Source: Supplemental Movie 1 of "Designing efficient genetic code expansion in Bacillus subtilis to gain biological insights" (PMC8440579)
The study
The authors build systems that let the bacterium Bacillus subtilis insert nonstandard amino acids (nsAAs) at TAG stop codons, and use them for labelling, photo-crosslinking and fine control of how much of a protein is made.

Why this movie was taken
It applies that control to cell division. FtsZ is a tubulin homolog whose filaments assemble into the cytokinetic Z-ring; MciZ is a small protein that acts on FtsZ. The MciZ gene carries a TAG codon, so full-length MciZ depends on added nsAA 2 (p-azidophenylalanine). Live cells (strain bGS543) carry an extra ftsAZ operon copy expressing mNeonGreen-FtsZ, the only signal shown (greyscale). All cultures had 100 µM IPTG to induce TAG-MciZ transcription. Six panels, different cells in each, labelled with nsAA 2 concentration: top row 0, 0.1, 0.3 µM; bottom row 1, 3, 10 µM. TIRF at 37 °C under agarose pads, one frame per second for 100 s, played at 30 frames per second. Scale bar 2 µm.

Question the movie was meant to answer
How do the arrangement and movement of FtsZ, and the shape of the cells, compare across nsAA 2 concentrations?

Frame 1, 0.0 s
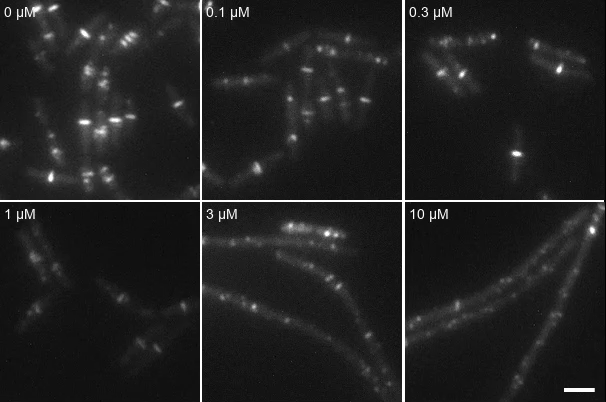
Bacillus subtilis divides by assembling FtsZ, a GTP-hydrolysing tubulin homolog, into short membrane-tethered filaments that gather at midcell as the Z-ring. Other work shows that these filaments treadmill, adding subunits at one end and losing them at the other, and that this motion helps condense the ring (PMC8079713); septal wall enzymes in this species appear to be driven mainly by wall synthesis itself (PMC10994842). MciZ, normally made during sporulation, is proposed to cap the minus end of FtsZ filaments, and its expression gives filamentous cells short of rings (PMC5045927). Here the ribosome completes MciZ only when it reads the TAG codon with nsAA 2, so the dose should set how much inhibitor each cell carries.

The cells have already adapted to their doses. At 0 and 0.1 µM, many short cells hold mNeonGreen-FtsZ in bright bars across the cell, the part of each Z-ring that TIRF lights near the coverslip; fainter spots are probably filaments not yet condensed into rings. Cells at 0.3 and 1 µM still build such bands, though they look dimmer at 1 µM. At 3 and 10 µM, most cells are long filaments running beyond the field, with FtsZ scattered in small spots along them: growth has continued while division failed. One short, bright cell at 3 µM suggests uneven response. Whether the FtsZ in these spots still treadmills cannot be judged from one frame.

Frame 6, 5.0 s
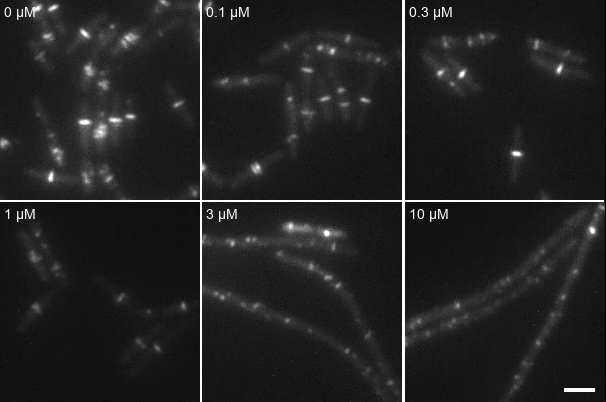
FtsZ polymers keep remodelling within seconds at every dose, so the cells carrying the most MciZ do not hold FtsZ in a frozen state. At 0 to 0.3 µM, the condensed midcell bands stay in place. That does not mean they are static: in other work, ring subunits turn over within seconds while the ring itself persists. The looser assemblies change shape instead. At 0 µM, clusters near the bands and lower in the same group of cells rearrange, and at 0.1 µM one compact spot opens into an arc.

In the long filaments at 3 and 10 µM, small foci fade while others appear elsewhere along the cell, and none gathers into a cross-band. This fits short polymers that assemble and fall apart, or move around the circumference out of the TIRF layer. At the roughly 30 nm/s reported for treadmilling, 5 s gives only about 150 nm of travel, so directed movement cannot yet be told from turnover. Cell shape is unchanged, as expected over so short a time.

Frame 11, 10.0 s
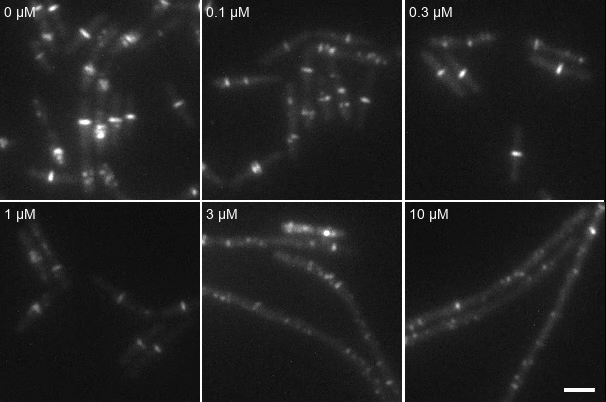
FtsZ is condensing into transverse structures at some sites and dispersing at others, all within a few seconds and mainly where MciZ is low. At 0 µM, a loose cluster next to a row of finished bands resolves stepwise into two or three closely stacked bars. This is what filaments coiled around a short stretch of the cell might look like as they bundle toward a ring, though the bars have not merged. A cluster in a nearby cell also compacts, while the pair below breaks into dimmer dots. At 0.1 µM, two weak spots near one cell's end give way to a single short crosswise focus, whereas other bands loosen into dots. The tight bands at 0.3 µM hold as fainter assemblies beside them fade.

At 3 and 10 µM, foci still come and go, but several persist near the same place, so turnover is uneven. None widens into a band, consistent with MciZ limiting filament length and bundling. Cell shape is unchanged.

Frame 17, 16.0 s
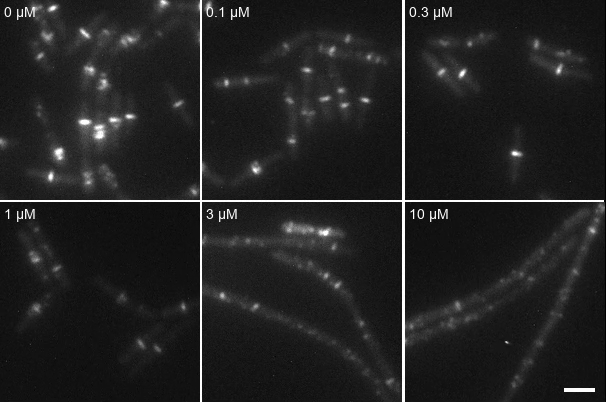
FtsZ filaments are drawing together into single transverse bands where MciZ is low, and the compact state lasts for at least several seconds. At 0.1 µM, neighbouring spots in one of the grouped cells join into a crosswise bar within about 2 s and stay joined. Just after, two diagonally offset foci near a cell end collapse into one. At 0 µM, the closely stacked bars resolve into two, still separate. In other work, proteins such as ZapA, SepF and EzrA help bundle treadmilling filaments into a ring; similar lateral association probably acts here. It is not uniform, because a loose pair nearby at 0.1 µM dims without condensing.

In the long filaments at 3 µM, a focus brightens and persists while others fade, so FtsZ can still accumulate locally, but the spot does not widen across the cell. At 10 µM, several foci also fade. This suggests that MciZ blocks the step from small cluster to ring rather than all assembly.

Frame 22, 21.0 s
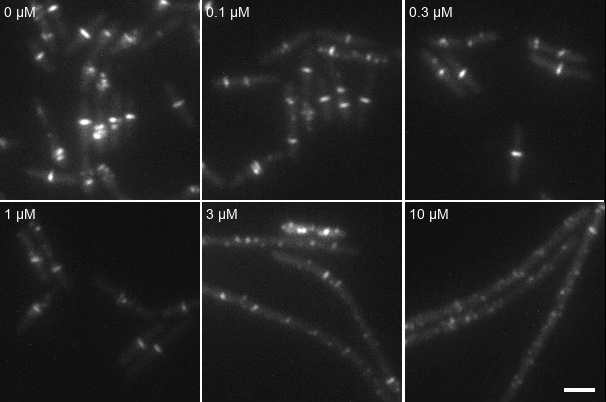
FtsZ keeps switching between loose and condensed states, and partial MciZ inhibition does not abolish condensation. At 1 µM, a spread cluster in one of the paired cells narrows into a short crosswise bar, and at 0.3 µM, faint neighbouring signals sharpen into a brighter focus. At 0 µM, two stacked spots near a cell end give way to one bar. The process can also reverse: the closely stacked bars at 0 µM become more irregular, and at 0.1 µM a weak transverse assembly in the grouped cells breaks into scattered dots. Young assemblies are probably weakly bundled, whereas established bands hold.

At 3 µM, diffuse signal in one long filament resolves over about 3 s into three foci spaced roughly 0.6 µm apart, and these do not merge. FtsZ can therefore still polymerise or cluster there; shortened filaments may associate too poorly to form a ring. At 10 µM, a prominent focus fades and no band replaces it.

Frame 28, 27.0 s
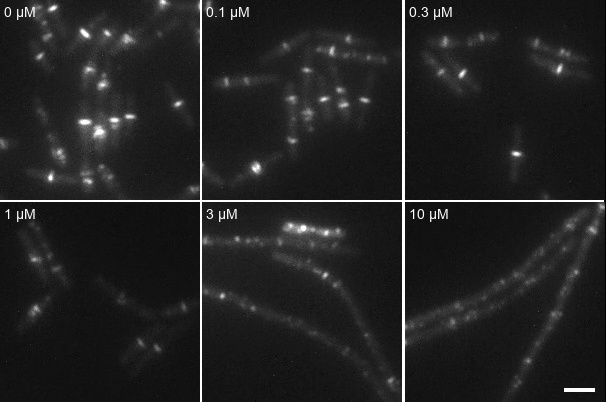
FtsZ assemblies at low MciZ are now consolidating, with satellite filaments apparently being absorbed into neighbouring bands. At 0 µM, the stacked assembly beside the finished bands contracts stepwise into one compact, still irregular mass, partly reversing its earlier loosening. In the next cell, a weaker spot flanking a band fades as a single bar remains, and a nearby cluster tightens crosswise. Filaments could be joining these bands, or depolymerising and returning subunits to the cytosolic pool; the images cannot separate the two. At 0.1 µM, a closely spaced double bar also draws together. Condensation is not one-way, however: a bright pair in another 0 µM cell breaks into dimmer dots, and a band at 1 µM loosens.

At 3 µM, the three spaced foci flicker in brightness but keep their spacing without merging. That fits a bundling defect, although sites about 0.6 µm apart might stay separate anyway. At 10 µM, new foci brighten along one filament while still forming no ring. No cell divides, but the bent 3 µM filament's tip has crept forward about 0.2 µm since the start, through growth or sliding.

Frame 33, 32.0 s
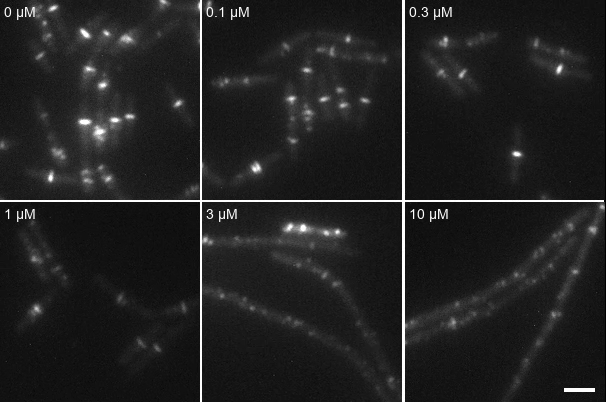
FtsZ filaments are being gained at some sites and lost at others within the same dose, so even a tight band is a balance that can tip. At 0.1 µM, one crosswise band weakens progressively while a band in a neighbouring cell strengthens, and in an isolated cell a single bar splits into dots. The double bar there reopens into two parallel bars, so its earlier merger did not last. A compact band at 0.3 µM also dims, so my statement that established bands hold was too general. At 1 µM, a faint cluster sharpens into a short bar, showing that condensation still works at that dose.

At 3 µM, the three spaced foci fade without ever merging, and new foci appear in another filament. The short bright cell clears FtsZ between its foci, leaving two pairs. Subunits probably return to the cytosol and reassemble elsewhere, too briefly to build a ring. At 10 µM, some foci turn over while others keep their places, and none forms a complete band. No cell constricts or divides over these seconds.

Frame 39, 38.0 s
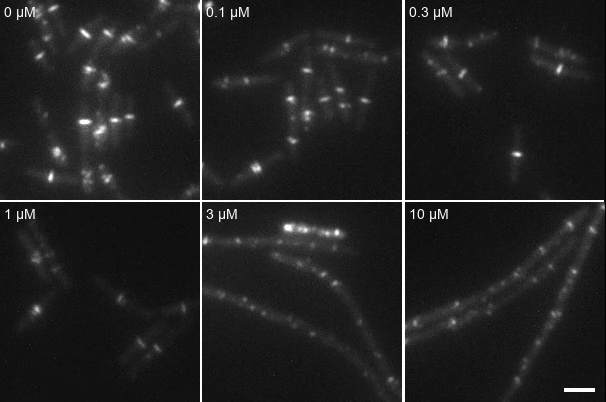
FtsZ is moving between bundled and opened forms faster than filament growth alone would easily allow. At 0 µM, a compact crosswise bar opens over about 5 s, from 33 s, into a curved arc reaching some 0.5 µm along the cell, with the arm gaining signal as the bar loses a little. That is near 100 nm/s, several times the reported treadmilling speed, so an existing bundle probably partly detached or bent, or new filaments nucleated alongside. The reverse occurs nearby: a loose cluster in a neighbouring cell condenses into one bright focus, and a weak spot sharpens into a bar. At 0.1 µM, one cross-band splits into two dots, while the double bar closes up again, so that pair seems to alternate between states.

At 3 µM, the short bright cell refills the gap between its foci and concentrates FtsZ near one end, so its earlier clearing was temporary. At 10 µM, several well-separated foci brighten along the filaments; some are slightly elongated crosswise, but none spans the cell as a full band. FtsZ still clusters there without completing rings, and no cell divides.

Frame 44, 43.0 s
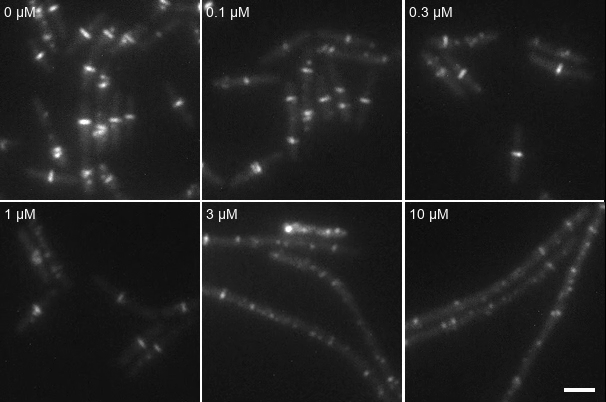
FtsZ at 0 µM stays opened out at one site while neighbouring sites reorganise. The arc keeps its hooked shape through 43 s, its side arm only beginning to dim, so an opened bundle can last for several seconds without either re-forming a bar or dispersing. The irregular mass beside the finished bands resolves into stacked bars, while in another cell a compact spot separates in two. At 0.1 µM, the double bar reopens, again alternating between states, and in an isolated cell one focus fades as its neighbour persists as a single bar.

At 3 µM, FtsZ in one long filament gathers from faint neighbouring spots into a brighter focus by about 42 s. This focus is elongated across the cell, about 0.45 µm against 0.3 µm along it, which resembles a short piece of band; residual uncapped filaments may still bundle there. Foci in the adjacent filament dim. At 10 µM, one focus gives way to two weaker ones, with no complete band forming.

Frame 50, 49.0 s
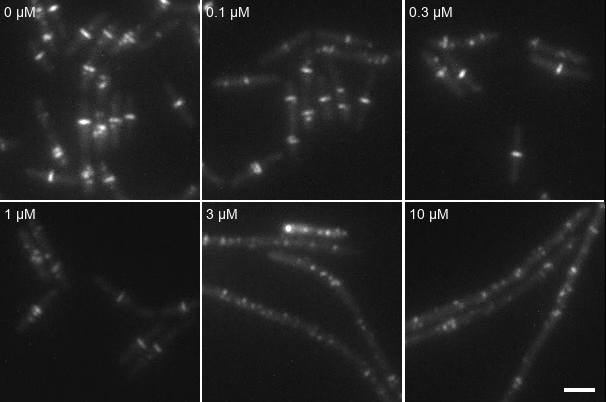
FtsZ gathered into crosswise structures is coming apart at both ends of the dose range, so short-lived bundles are not unique to cells with much MciZ. At 3 µM, the crosswise focus in the lower filament dims over about 4 s, leaving a row of small foci along the neighbouring stretch. Subunits could be reassembling there from the cytosol, though transfer between these sites cannot be shown. At 0 µM, the arc also fades as its bar and side arm both lose signal. In the next 3 µM filament, foci brighten along the bend without joining into a ring. In the short bright cell, diffuse FtsZ between the foci resolves into spots, while its intense end focus persists; that unusually stable deposit may be an aggregate.

Where MciZ is low, condensation still produces bands. At 0 µM, a scattered pair near one cell end becomes a single bar, and at 0.1 µM, a satellite spot vanishes as its adjacent band sharpens. The isolated double bar stays open. At 1 µM, a compact cluster disperses into dots. At 10 µM, some foci turn over and others hold their place without widening into bands.

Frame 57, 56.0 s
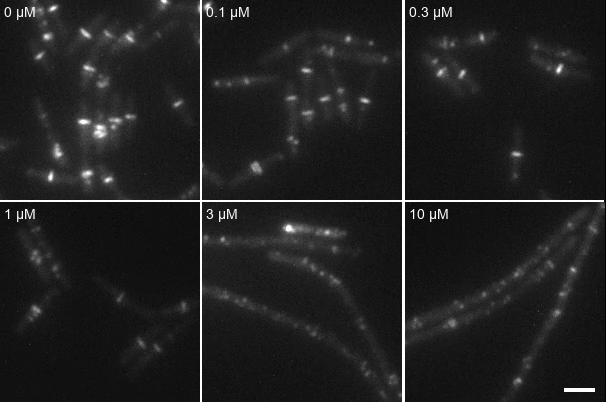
Where MciZ is low, FtsZ is condensing into single crosswise bands at several sites at once, while one existing band comes apart. At 0 µM, a loose cluster near a cell end resolves into one bar, as does the irregular cluster at the end of a row of bands. The stacked assembly beside the finished bands brightens but stays open. At 0.1 µM, two offset spots in the grouped cells become one bar, while the band at the end of a neighbouring cell splits by about 52 s into dots that stay apart. Its double bar remains open, so its earlier alternation has slowed. At 0.3 µM, one focus sharpens crosswise, and a faint new focus appears toward the end of a cell that keeps its band.

At 10 µM, neighbouring foci gather into one brighter spot, and another appears lower in the next filament; neither becomes a clear band. FtsZ can therefore still coalesce there, probably without enough long filaments to encircle the cell. At 3 µM, many foci weaken, though bleaching may contribute.

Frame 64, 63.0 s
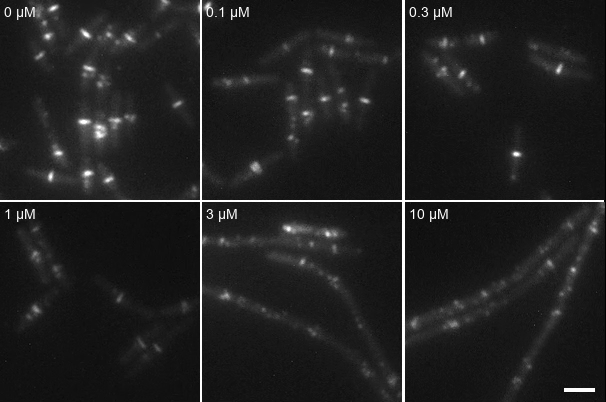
FtsZ in the MciZ-inhibited filaments can still concentrate locally, and here a small cluster takes on a ring-like orientation. At 3 µM, several foci along the bent filament weaken while one nearer its end brightens by about 60 s into a short crosswise bar that is still brightening at 63 s. In the lower filament, scattered spots gather into a brighter cluster. Probably a few filaments escape capping long enough to bundle, though neither site becomes a full band. The short bright cell's end focus dims as a second focus strengthens toward its other end. That weakens my aggregate suggestion, since FtsZ there seems exchangeable. At 10 µM, one cluster also sharpens crosswise while a lower focus loosens.

Where MciZ is low, remodelling still runs both ways. At 0 µM, an elongated cluster contracts to one focus, while a band at the end of the row breaks into dots. At 0.1 µM, a loose cluster sharpens into a bar, and small foci appear in a cell between its band and lower spots. The bent 3 µM filament's tip has advanced about 0.5 µm since the start; no cell divides.

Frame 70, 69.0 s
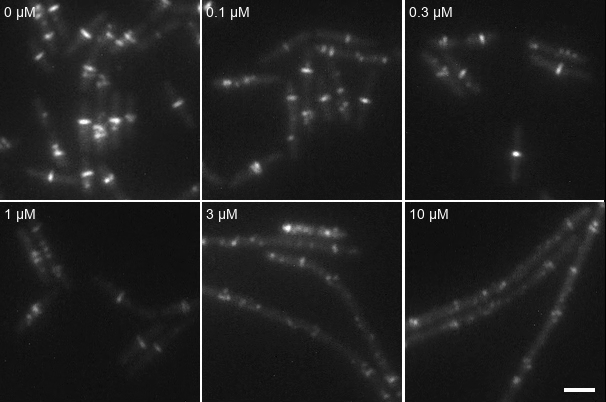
FtsZ is being redistributed between neighbouring assemblies, and satellite filaments next to rings prove short-lived even where MciZ is low. At 0.1 µM, the small foci between a cell's band and its lower spot are gone by about 67 s while the band and spot remain. At 0.3 µM, the faint focus near the end of the banded cell, which I noted forming earlier, also fades as its band stays compact. Small filament clusters probably lose subunits more readily than bundled rings, though escape from the TIRF layer is possible. Condensation and loosening continue side by side: at 0 µM one bar in the central row strengthens while a band in a neighbouring cell splits into offset spots.

At 3 µM, the crosswise cluster in the lower filament opens and dims, but the short bar in the bent filament holds its place, and a new focus appears nearer that filament's tip. Bundles there therefore differ in lifetime from site to site. The short cell's end focus recovers, further evidence against an inert aggregate. At 10 µM, one focus splits in two without forming a band.

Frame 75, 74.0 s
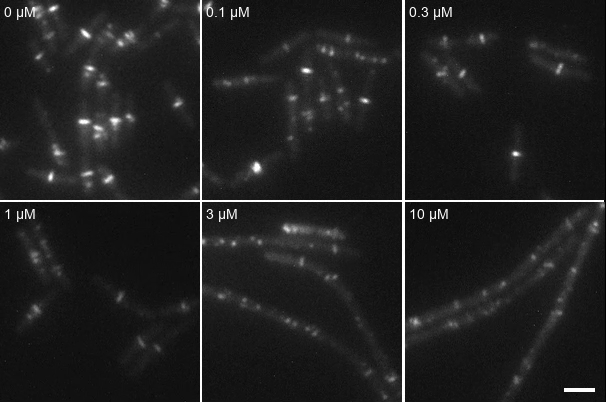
FtsZ is condensing in one cell while disassembling in another, so the changes are local rather than a shift in conditions across the field. Each cell draws on its own subunit pool, but sites within one cell also diverge, so local bundling must matter too. At 0.1 µM, the long-open double bar closes and brightens into one compact mass by about 72 s and stays closed; bleaching cannot explain that gain. Filaments probably bundle and recruit cytosolic subunits. Over the same seconds, the bright end focus of a nearby cell fades to weak dots, probably as filaments disassemble or leave the TIRF layer. At 0 µM, the loose cluster left where the arc had been sharpens into a bar by about 72 s, while the stacked mass thins into separate bars and another cell's focus loosens.

At 3 µM, foci emerge as small pairs along the lower filament without fusing. In the bent filament the tip focus disappears, yet the crosswise bar behind it remains. The short cell's end focus spreads into weaker spots, further evidence of exchange. At 10 µM, a new focus appears in the upper filament by 73 s but builds no ring. No cell divides, and the bent filament's tip is now about 0.7 µm ahead of its starting point.

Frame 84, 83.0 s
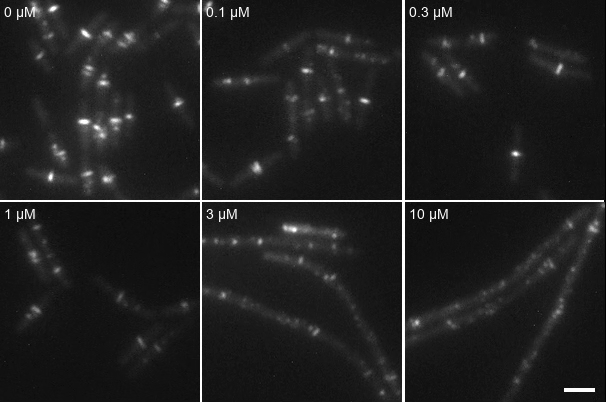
FtsZ bundles that had just gained subunits are losing them again, while condensation continues elsewhere, so compaction alone does not commit a site to a lasting ring. At 0.1 µM, the compact mass made from the double bar dims and loosens from about 77 s, ending as an irregular cluster. A tight band in the grouped cells stays bright meanwhile, so bleaching is unlikely to be the whole cause. A single focus in another grouped cell also separates into two. At 0 µM, the new bar at the former arc site gains more FtsZ until about 78 s and stays compact, while a neighbouring band gains a second bar parallel to it by about 82 s and a bar at the lower end of that group breaks into uneven spots.

At 3 µM, the small pairs in the lower filament give way to one short crosswise bar by about 82 s, and the bar in the bent filament persists, so MciZ makes such structures shorter and sparser rather than impossible. The short cell concentrates FtsZ at its end again. At 10 µM, several foci in the upper filament fade and a neighbouring cluster spreads, without forming bands.

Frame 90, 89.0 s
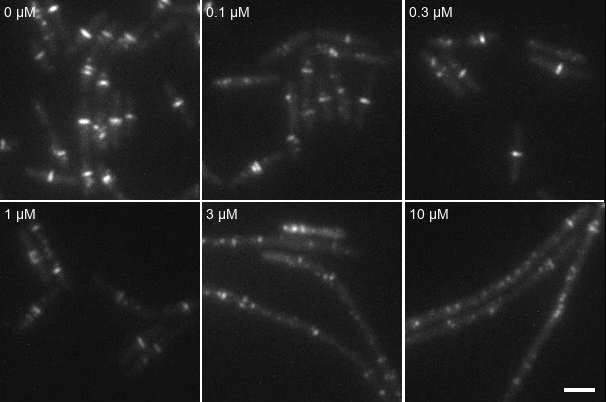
FtsZ is settling into single crosswise bands at several low-MciZ sites at once, while the same seconds bring mainly separate foci where MciZ is high. At 0 µM, an elongated cluster contracts to one bar by about 87 s, a diffuse cluster at the lower end of the central group tightens into a bright focus by 88 s, and the irregular mass beside the finished bands dims. At 0.1 µM, paired spots in two of the grouped cells each become one focus or bar, but the former double bar stays an irregular cluster. Loosening continues too: one focus at 0.3 µM breaks into dots, as does a bar at 1 µM from about 85 s.

At 3 µM, the lower filament's crosswise bar narrows to a compact spot that stays bright, so its filaments change arrangement without being lost. Further along the same cell one focus brightens strongly, and three small foci beside it build up from about 85 s without fusing. FtsZ may reach them from the shared cytosol. The bent filament's bar is still there, though weaker. The short cell's end deposit separates into a row of spots. At 10 µM, some foci brighten and others fade, with no bands.

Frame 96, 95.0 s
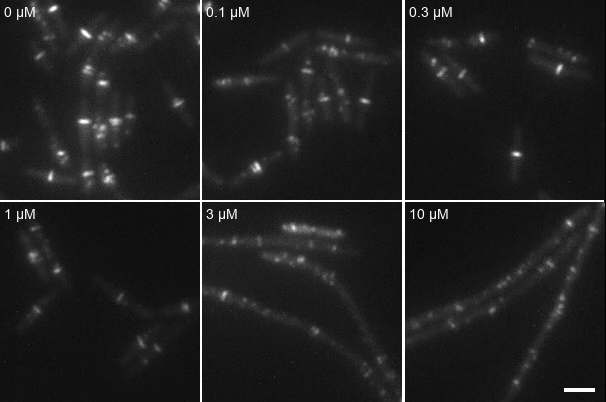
FtsZ is still condensing at intermediate MciZ doses, so partial inhibition does not prevent bundling. At 1 µM, a loose cluster in one cell tightens into a crosswise bar by about 92 s and holds, and at 0.3 µM neighbouring spots align into a short bar. At 0 µM, the bright focus at the lower end of the central group, compact only seconds ago, opens into several dots by 94–95 s, and a band in the upper row also fragments. Young bundles therefore come apart even without added nsAA, probably as part of normal remodelling.

At 3 µM, the bright focus in the lower filament stretches into a short crosswise bar from about 92 s while the trio beside it fades. Subunits may pass through the shared cytosol, but transfer cannot be shown. In the bent filament the older bar brightens again, and diffuse signal nearer the tip resolves into separate foci from about 93 s, suggesting fresh polymerisation or clustering. The short cell's row of spots becomes more diffuse. At 10 µM, foci turn over at some sites and persist at others without forming complete bands. The bent filament's tip is now almost 1 µm ahead of its starting point, and no cell has divided.

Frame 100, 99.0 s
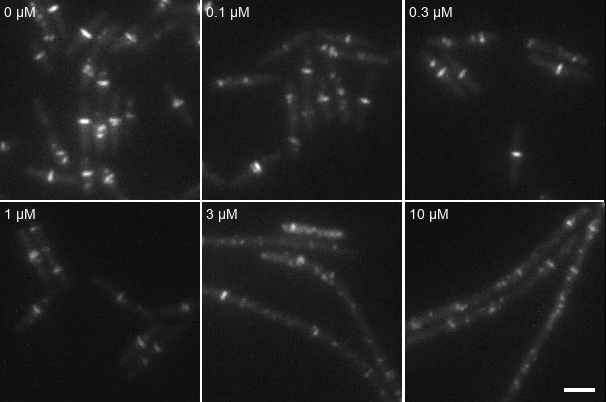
FtsZ ends the movie as it began, remodelling at every dose but maintaining compact bands mainly where MciZ is low. At 0 µM, the scattered mass beside the finished bands resolves by about 97 s into two stacked spots, while a neighbouring bar dims and a cluster in the upper row fades. At 0.1 µM, the end cell of the group loses its scattered signal and keeps one brighter focus, and the isolated cell again shows two close parallel bars, which tighten. A bar at 0.3 µM splits in two.

At 3 µM, the lower filament's crosswise bar has now held for about 7 s, and the bent filament's cluster has kept its place since about 60 s, so some bundles last even there, possibly where uncapped filaments gather. Behind it, two foci disperse into a row of weaker ones. At 10 µM, some foci turn over, but several of the brightest sit where foci were seen at the start.

Overall, higher MciZ goes with smaller, less complete FtsZ bundles rather than with loss of clustering or of long-lived sites. The long cells are the accumulated result of missed divisions before imaging; directed treadmilling remains unresolved here.

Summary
FtsZ polymerises into short filaments that bundle into crosswise Z-ring bands. MciZ, proposed in other work to cap filament minus ends (PMC5045927), opposes this, and nsAA 2 should set how much full-length MciZ each cell makes. The cells had adapted before 0 s: short with bright bands at low dose, long filaments with scattered foci at 3 and 10 µM.

FtsZ remodelled at every dose. At 0 µM a bar opened over about 5 s into an arc (33–38 s), loosened into a cluster (about 50–68 s), and re-formed a bar by about 72 s that lasted to the end. At 0.1 µM a double bar opened, fused (about 72–74 s) and reopened, while some bands, such as the lone one at 0.3 µM, lasted throughout. At 3 µM many foci came and went, but one short crosswise cluster in the bent filament held from about 60 s to the end. At 10 µM weak foci turned over while several bright ones kept their places for most or all of the movie.

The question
Partly answered. Arrangement and shape differ clearly at 0 s and still do at 99 s: compact bands in short cells at 0–0.3 µM, dimmer bands and clusters in short cells at 1 µM, and mostly separate foci in long filaments at 3 and 10 µM. FtsZ is also less concentrated at high dose: the brightest 2% of the cell area is about 4.5 times the mean at 0 µM, nearly 4 times at 0.1–1 µM and about 3 times at 3 and 10 µM. Many high-dose foci are elongated crosswise (about 0.4–0.55 µm, against 0.3 µm along the cell), like incomplete bands. The main change lies between 1 and 3 µM, though 3 µM is mixed.

Movement is answered less well. The FtsZ pattern is more stable at low dose: after 20 s its correlation with itself is 0.83–0.89 at 0–1 µM, 0.66 at 3 µM and 0.78 at 10 µM, so the loss of stability does not simply follow dose. A few signals shift steadily across the cell (one 10 µM focus moves about 0.2 µm between 22 and 48 s), but they are too few and slow to measure treadmilling. Few cells are shown, MciZ was not measured, brightness may not be comparable between panels, and no control separates MciZ from nsAA 2 itself.

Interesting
First, the bent filament at 3 µM advances its tip about 1 µm in 99 s (about 10 nm/s). A focus about 5 µm behind the tip moves forward almost as far, while one near the field edge moves about half as much or less, so the whole end is pushed forward from behind rather than extended at the tip. Wall growth further back would do this, as could sliding or bending. Spacing between long-lived foci in the neighbouring filaments barely changes over the same time, which weakens the growth reading. Confidence is low to moderate; pulses of fluorescent D-amino acids as wall marks would decide.

Second, FtsZ foci hold or recur at fixed places in the long filaments. At 10 µM the brightest such sites are often about 3 µm apart, close to a cell length (compare 0, 49 and 99 s). These may be division sites that FtsZ still finds despite MciZ, perhaps gaps between nucleoids. In other work Noc keeps FtsZ filaments from spreading from rings over the chromosome, rather than selecting the site (PMC7858058). Confidence is low to moderate; imaging DNA with FtsZ, with and without Noc or MinCD, would test this.

Third, the short cell at 3 µM is much brighter than its neighbours, and its intense end focus (about 36–72 s) later spreads. Excess FtsZ might outcompete MciZ, or the cell may be unhealthy or respond poorly to nsAA 2. Confidence is low; measuring MciZ, FtsZ and viability in single cells would help.

